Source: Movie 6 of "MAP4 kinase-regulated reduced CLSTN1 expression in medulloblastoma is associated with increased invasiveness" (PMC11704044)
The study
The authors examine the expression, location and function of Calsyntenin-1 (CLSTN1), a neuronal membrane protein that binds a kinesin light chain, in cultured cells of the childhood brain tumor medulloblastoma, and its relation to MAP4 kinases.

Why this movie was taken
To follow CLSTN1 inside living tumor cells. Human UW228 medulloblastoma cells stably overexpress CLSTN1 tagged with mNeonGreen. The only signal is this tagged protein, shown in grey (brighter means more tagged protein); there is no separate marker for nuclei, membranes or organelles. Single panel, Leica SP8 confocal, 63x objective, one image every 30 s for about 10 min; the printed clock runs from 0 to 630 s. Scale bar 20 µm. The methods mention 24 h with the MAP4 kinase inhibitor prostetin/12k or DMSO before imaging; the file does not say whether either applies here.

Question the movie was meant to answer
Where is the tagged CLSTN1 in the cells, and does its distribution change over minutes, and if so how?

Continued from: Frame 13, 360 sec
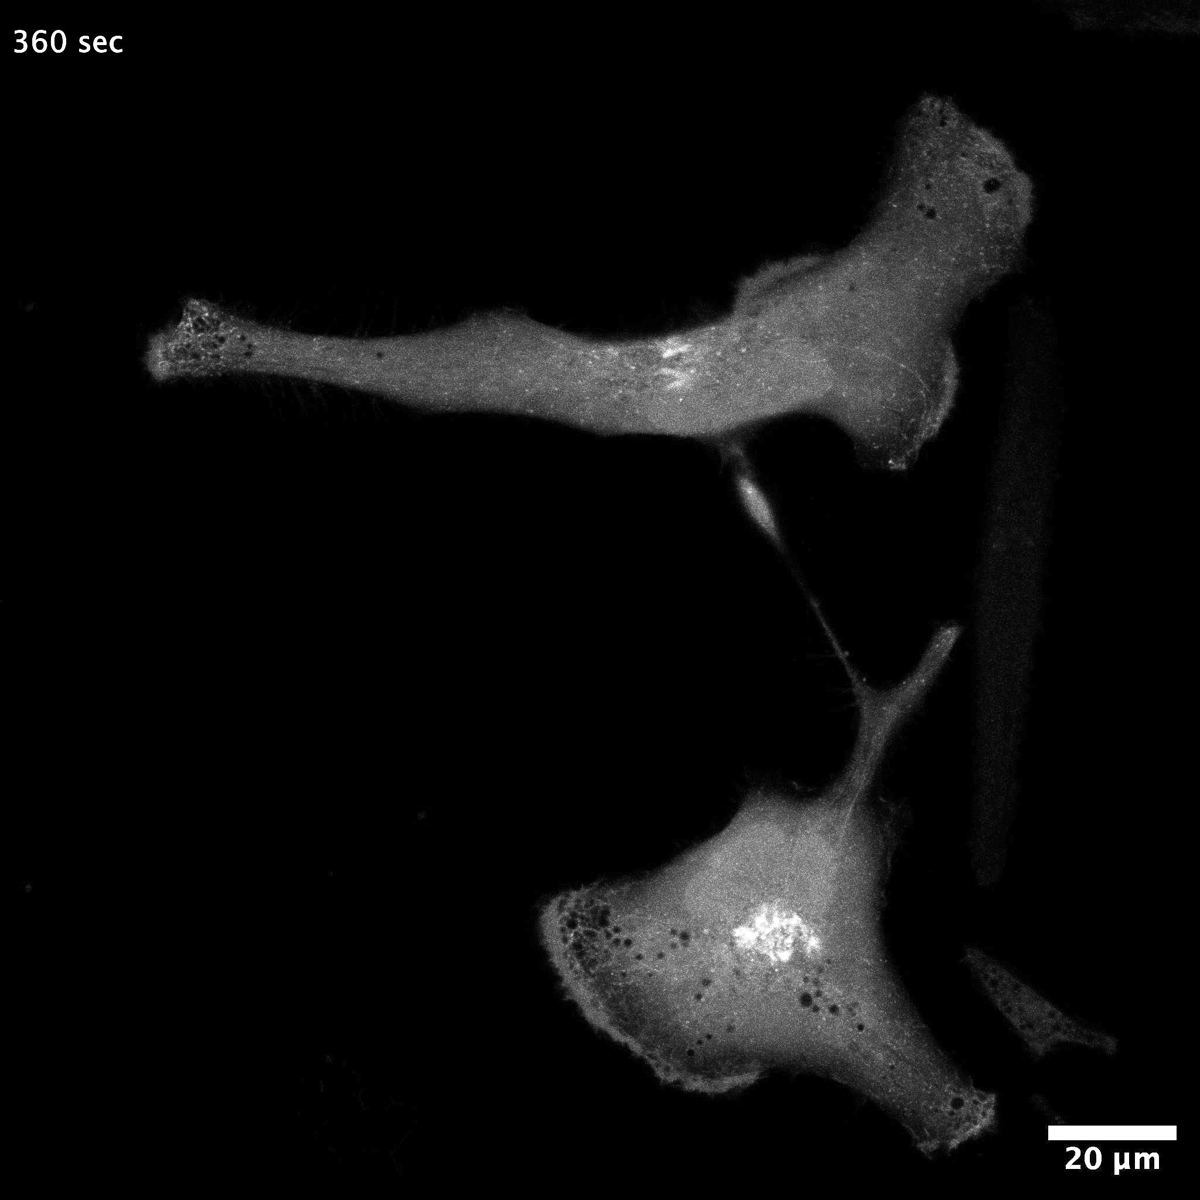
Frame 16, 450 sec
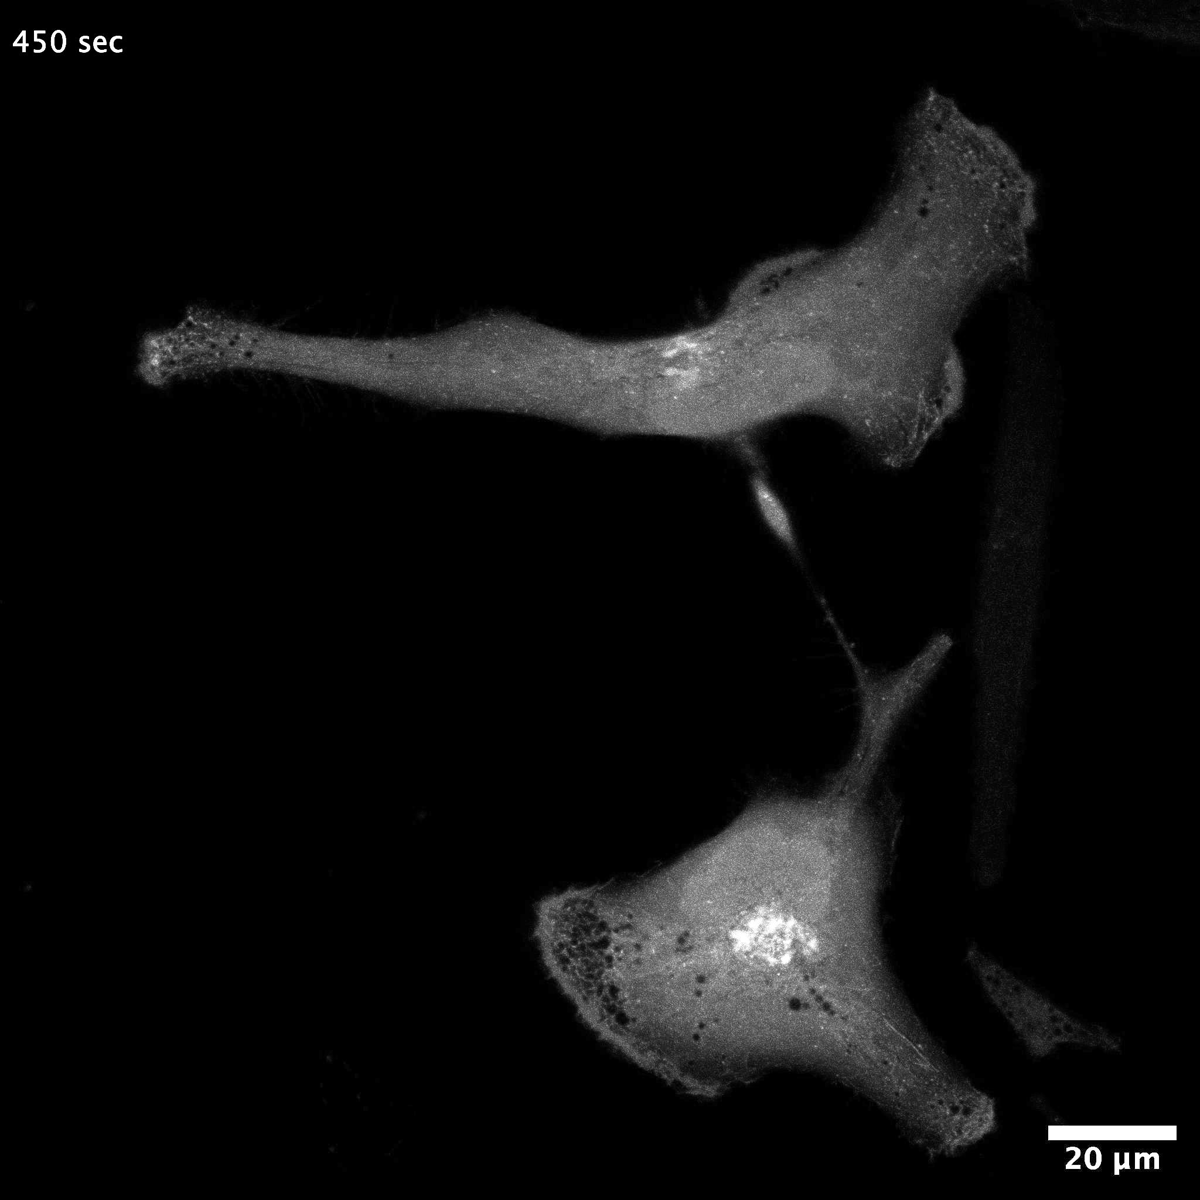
The lower cell's left margin now takes up or swells vacuoles faster than they disperse. Between 360 and 450 s the band becomes a foam, its thin walls outlined by CLSTN1, and spreads along the margin behind the lamella; the dark area there grows by about half. Continued macropinocytosis with crowding or fusion fits best. The lamella's far end meanwhile draws back about 5 µm, so protrusion seems to be concentrating on the vacuole-rich side.

In the upper cell, small vacuoles appear in the concave flap by 420 s and persist, so even this CLSTN1-poor edge may internalize membrane. The broad end's large vacuole is present at 390 s but gone at 420 s; collapse, reopening to the outside or leaving focus are all possible. The arching thread lasts until 390 s and is then lost, while several short threads line the lower lobe's margin; whether it fed them cannot be told.

The process's swelling moves another 2–3 µm while the side branch shortens about 2 µm and the trunk below the fork thickens, so branch material and tension are probably being redistributed. Another thread shows toward the lower cell's right-hand end by 450 s. The upper cell's store drifts about 1 µm more with its nucleus as the narrow end advances a similar distance the other way; the lower store hardly moves.

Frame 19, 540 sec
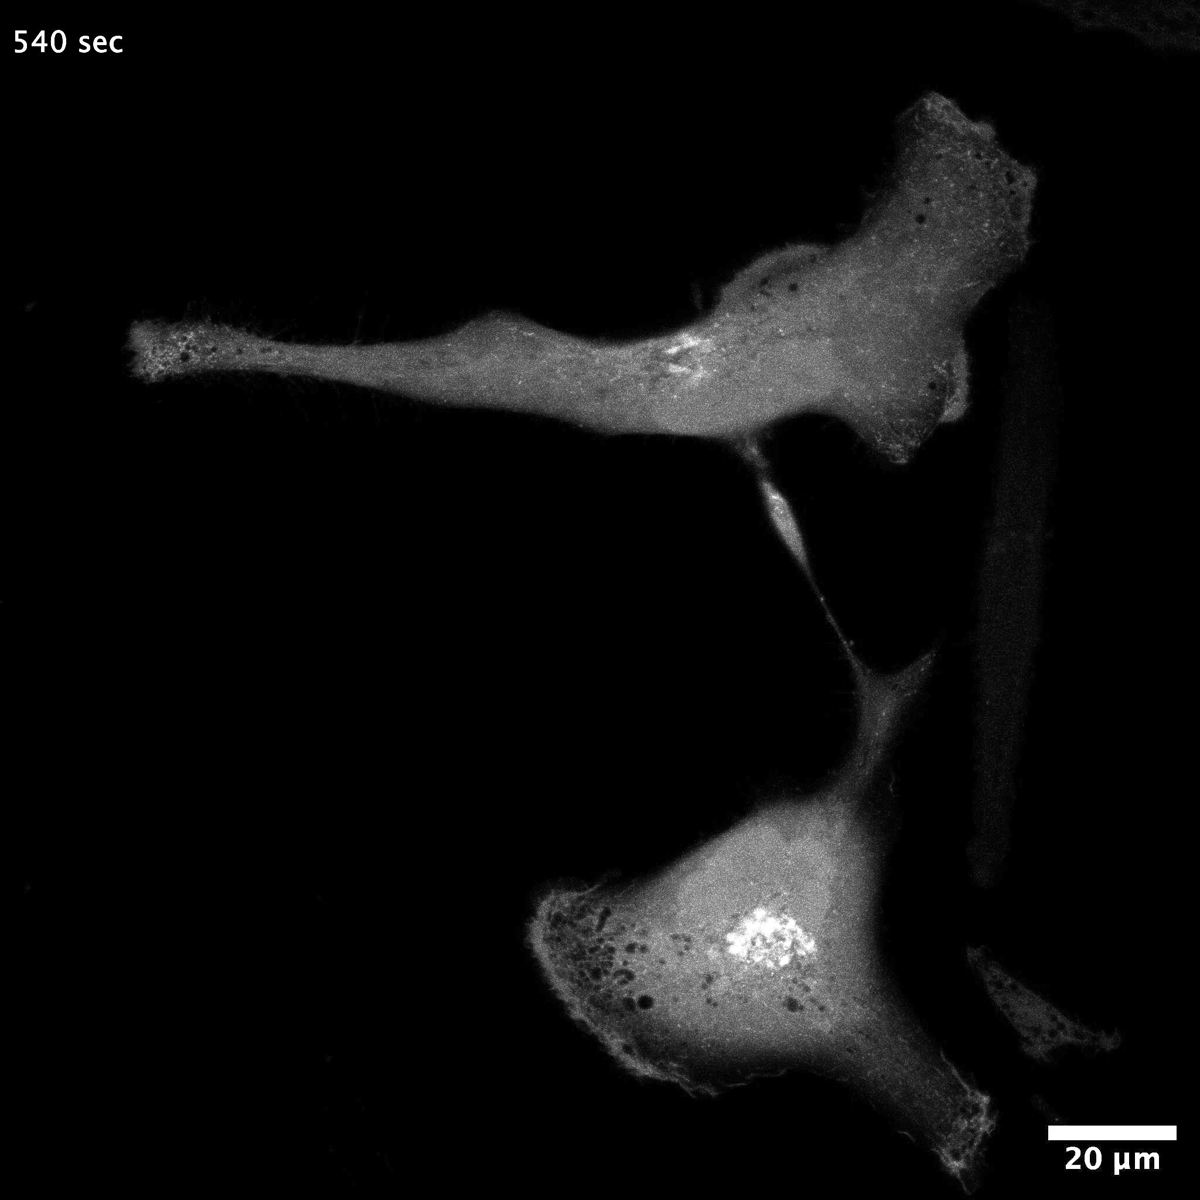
The lower cell's vacuole band coarsens along its inner edge instead of simply clearing. A crowded foam still fills the left margin at 540 s, but the vacuoles facing the nucleus become larger and separate, some elongated or curved, as expected if macropinosomes fuse, tubulate and mature. A large one at the inner edge, probably the same throughout, rounds up and moves about 4 µm inward in 90 s, close to the rate seen in the upper cell's broad end, so similar slow flow or intermittent dynein pulling may act in both.

A thread toward the right-hand end appears several micrometres farther out by 480 s, then is lost by 510 s. This agrees with outward tubular transport, though substitution by another thread remains possible. That end then sends out a spike about 4–5 µm long. The process's side branch withdraws about 2 µm by 510 s, then tapers and draws back farther. The swelling lengthens toward the fork, more like deformation under tension than cargo movement.

In the last image the lower cell's nucleus brightens and its thin regions fade at once, while the upper cell hardly changes, so a focus step rather than CLSTN1 loss explains the fading there. The upper cell's store moves another 1 µm with its nucleus while its narrow end advances and the stalk thins further; the lower store stays beside its nucleus.

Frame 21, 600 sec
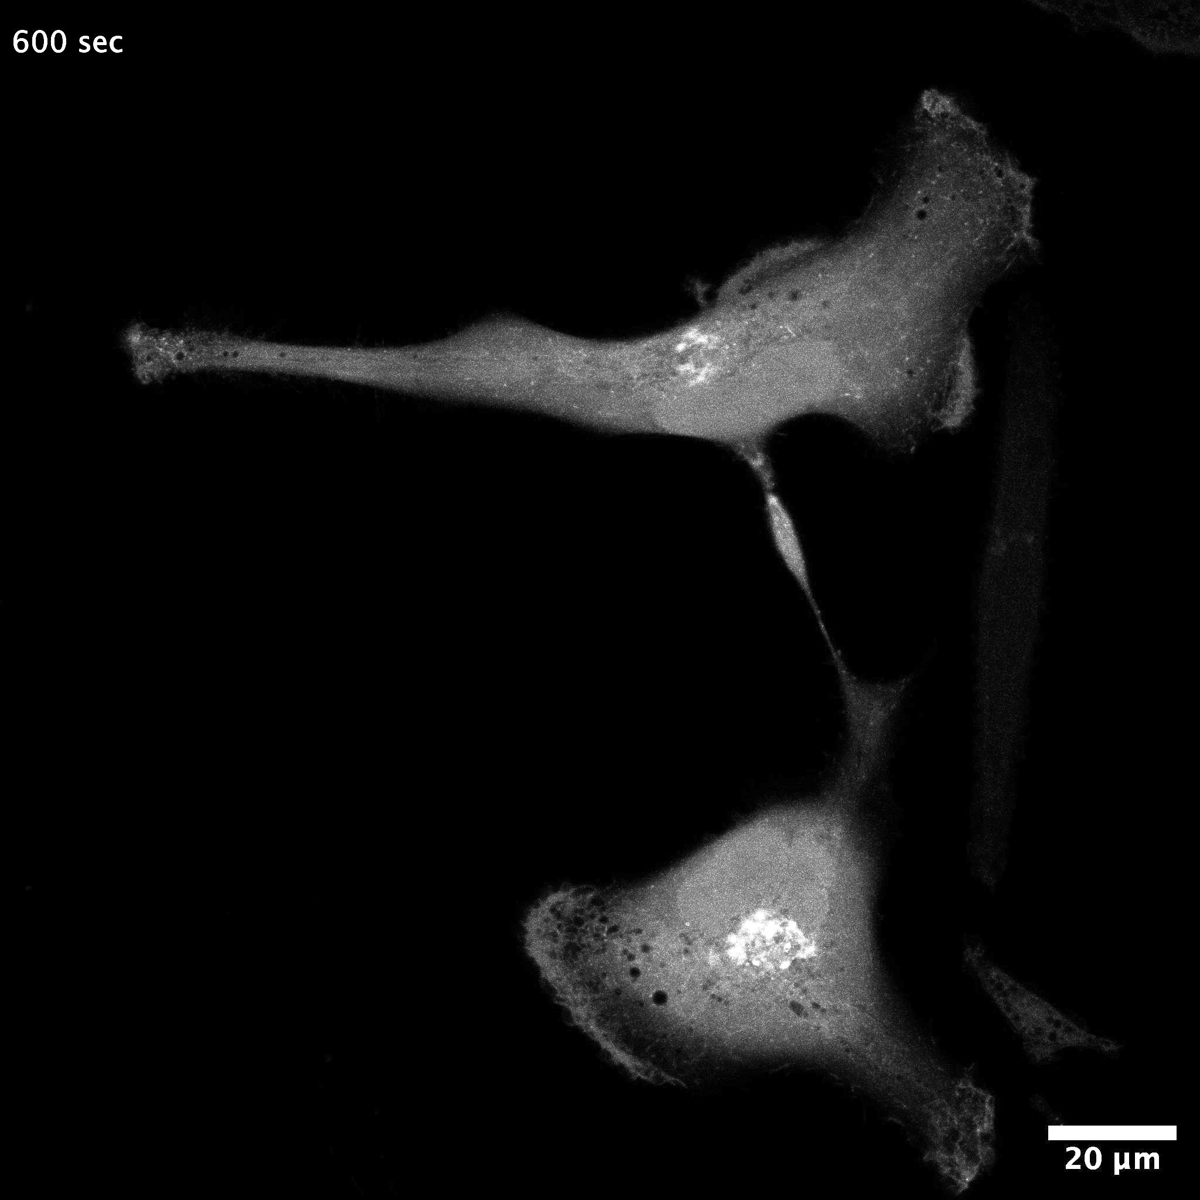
The lower cell's forked process is losing its pull toward the dim neighbour. The side branch shortens by about 5–6 µm, apart from a faint remnant, and the fork shifts about 3 µm away from that neighbour. The swelling meanwhile slides about 3 µm toward the fork. Release of a weak adhesion would let the remaining strand straighten, which supports tension rather than cargo transport; a focus step makes the branch look fainter, but not displaced.

Vacuole clearance begins: the lower stretch of the band empties and vacuoles at its inner edge round up separately, while a crowded group remains at the left corner. The largest moves another 2–3 µm inward, still about 0.04 µm/s. More vacuoles stand out behind the upper cell's concave flap, consistent with uptake there, and a small new tuft grows beside the flap. The lower lobe's ruffled tip fades as this cell's plane changes, so its loss is uncertain. The lower cell's right-hand end fills with meshwork.

In the upper cell, fine threads appear at 570 s but are mostly gone by 600 s. Such brief visibility fits moving tubules or focus drift, and weakens the earlier matching of threads between images. Its Golgi-like elements regroup while moving another micrometre with the nucleus; the lower store stays beside its nucleus.

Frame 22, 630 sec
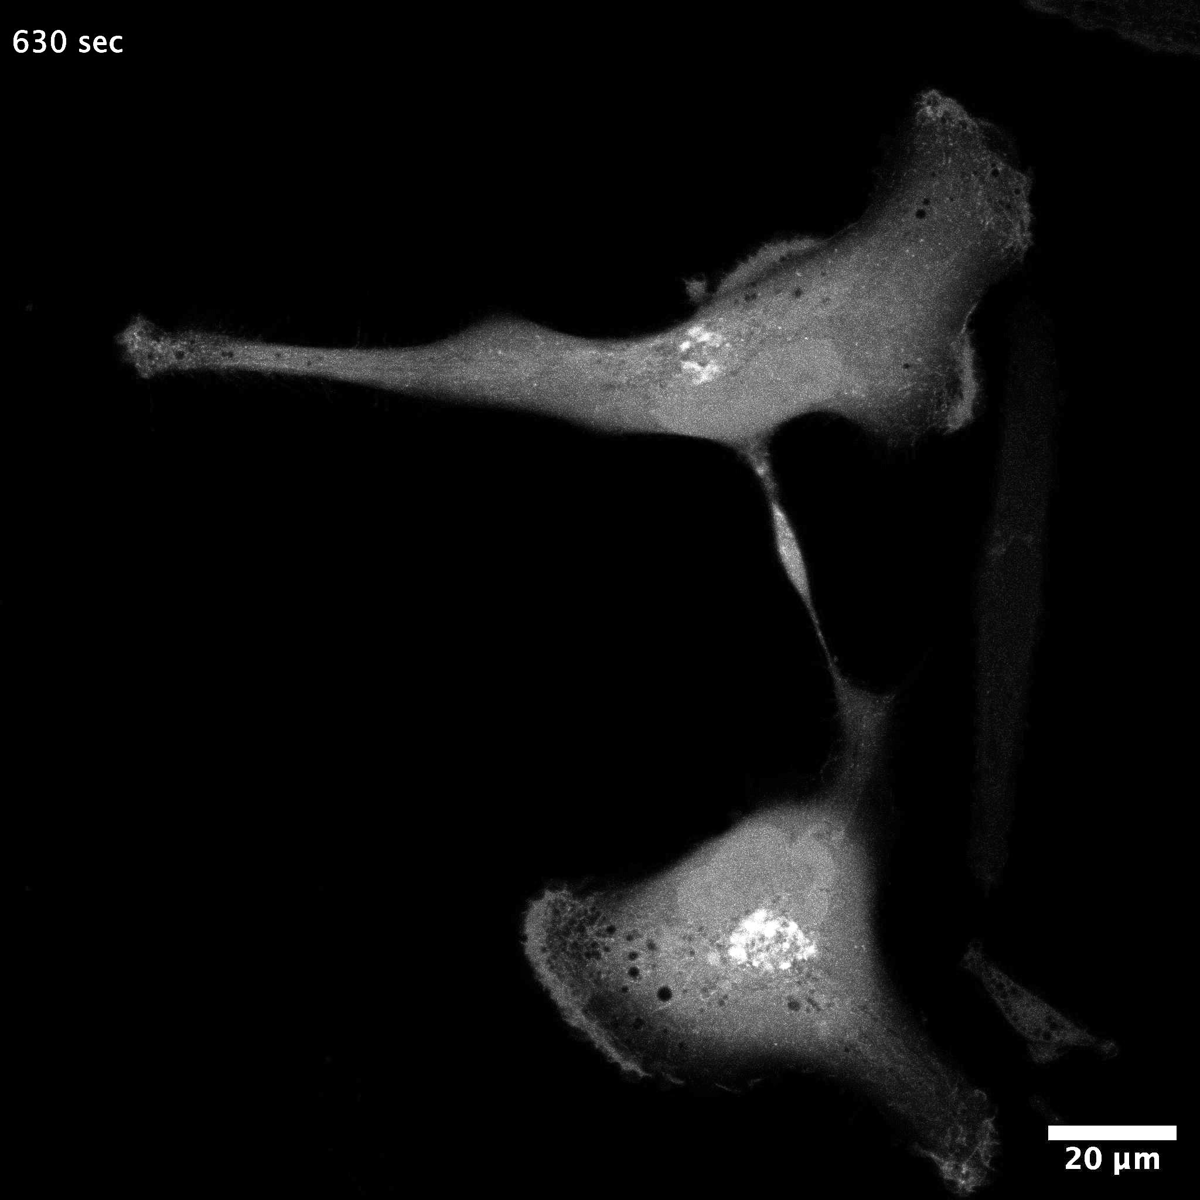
The lower cell's process continues to recoil: the corner that bore its side branch draws back another 3–4 µm from the dim neighbour, while the swelling slides about 2 µm toward the fork and keeps its spindle shape. A process straightening after losing one anchor would behave this way, so the swelling's travel still doesn't show CLSTN1 transport.

Vacuole clearance continues but is incomplete. The lower cell's largest vacuole moves about 1 µm inward with a few separate, round ones beside it, while small vacuoles stay crowded at the left corner. The lamella's far end thins and the right-hand meshwork shrinks, so protrusion is still being redistributed.

In the upper cell, the Golgi-like elements gather into two tighter groups and shift about 1 µm, while a short bright streak beside the nucleus disappears, having left or gone out of focus. Over 630 s this store has travelled nearly 8 µm with its nucleus while the narrow end advanced about 9 µm the opposite way and its stalk thinned to about 5 µm, so the cell has stretched. Tagged CLSTN1 otherwise changes mainly at the moving periphery. Both perinuclear stores persist without obvious depletion, although balanced export and resupply would look the same. Directed carrier transport remains unproven at this sampling rate.

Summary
CLSTN1 is a membrane-spanning kinesin-1 adaptor. In both well-expressing medulloblastoma cells, the tagged protein maintains a bright store beside the nucleus, probably Golgi, plus scattered puncta and a peripheral pool in ruffles and around vacuoles. The margins change most. The lower cell's rim begins ruffling by 60 s, vacuoles crowd behind its left margin by 180 s and form a foam by 450 s. Larger vacuoles then separate from its inner edge and move inward by 540–630 s, at about 0.04 µm/s, while the left corner stays crowded. Macropinocytosis and maturation would explain this, though no closure was seen.

Over 630 s the upper cell's store travels nearly 8 µm toward the broad end, beside a nucleus that moves the same way. The narrow end meanwhile advances about 9 µm in the opposite direction and its stalk thins from about 13 to 5 µm. The broad end's upper corner hardly moves, though its lower lobe spreads several micrometres. The store is thus held to the nucleus rather than to the substrate, in a cell that stretches rather than one whose tail follows its front. The lower store shifts only about 3 µm. The forked process withdraws its side branch slowly from about 330 s and faster after 510 s, probably after losing an anchor.

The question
Partly answered. At 0, 90 and 630 s, tagged CLSTN1 is clearly perinuclear, punctate and enriched at ruffled, vacuole-rich ends, with a diffuse haze. Its peripheral distribution changes within minutes as ruffles and vacuoles reorganize (90, 360, 540 s), while the perinuclear stores persist without obvious depletion. Organelle identity is inferred, because no marker is present. Directed vesicle transport isn't resolved: images 30 s apart cannot follow carriers moving at about 1 µm/s, and the thread near 360 s is only suggestive. Abrupt focus steps at about 60–90 s and 540–570 s limit brightness comparisons; the slow dimming between them largely recovers, which argues against bleaching or net loss. Overexpression may alter localization, and the unknown treatment prevents any conclusion about MAP4 kinases.

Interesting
First, the process's upper end and swelling move about 5–9 µm in the same general direction as the upper cell's body, and by 630 s that cell's edge is drawn into a small cone at the junction. Until about 510 s the swelling mostly follows the upper cell sideways; afterwards it slides toward the recoiling fork. This suggests a mechanical link, perhaps an adhesion or a remnant division bridge (moderate confidence; cytoplasmic continuity unknown). Membrane labelling, 3D imaging and photobleaching on one side would test it.

Second, diffuse signal over the nuclei may be a cleaved CLSTN1 tail, since other work shows secretase processing, or freed fluorophore or out-of-focus cytoplasm (low confidence; tag position isn't given). Blotting, z-stacks and γ-secretase inhibition would help distinguish these.

Third, the lower cell's store looks lumpier at 540–630 s than at 0–90 s, but its area and typical grain size (about 0.55 µm) hardly change, so rearrangement of Golgi elements or focus is likelier than swelling (low confidence). Golgi and endosome markers in z-stacks, at lower light doses, would test it.

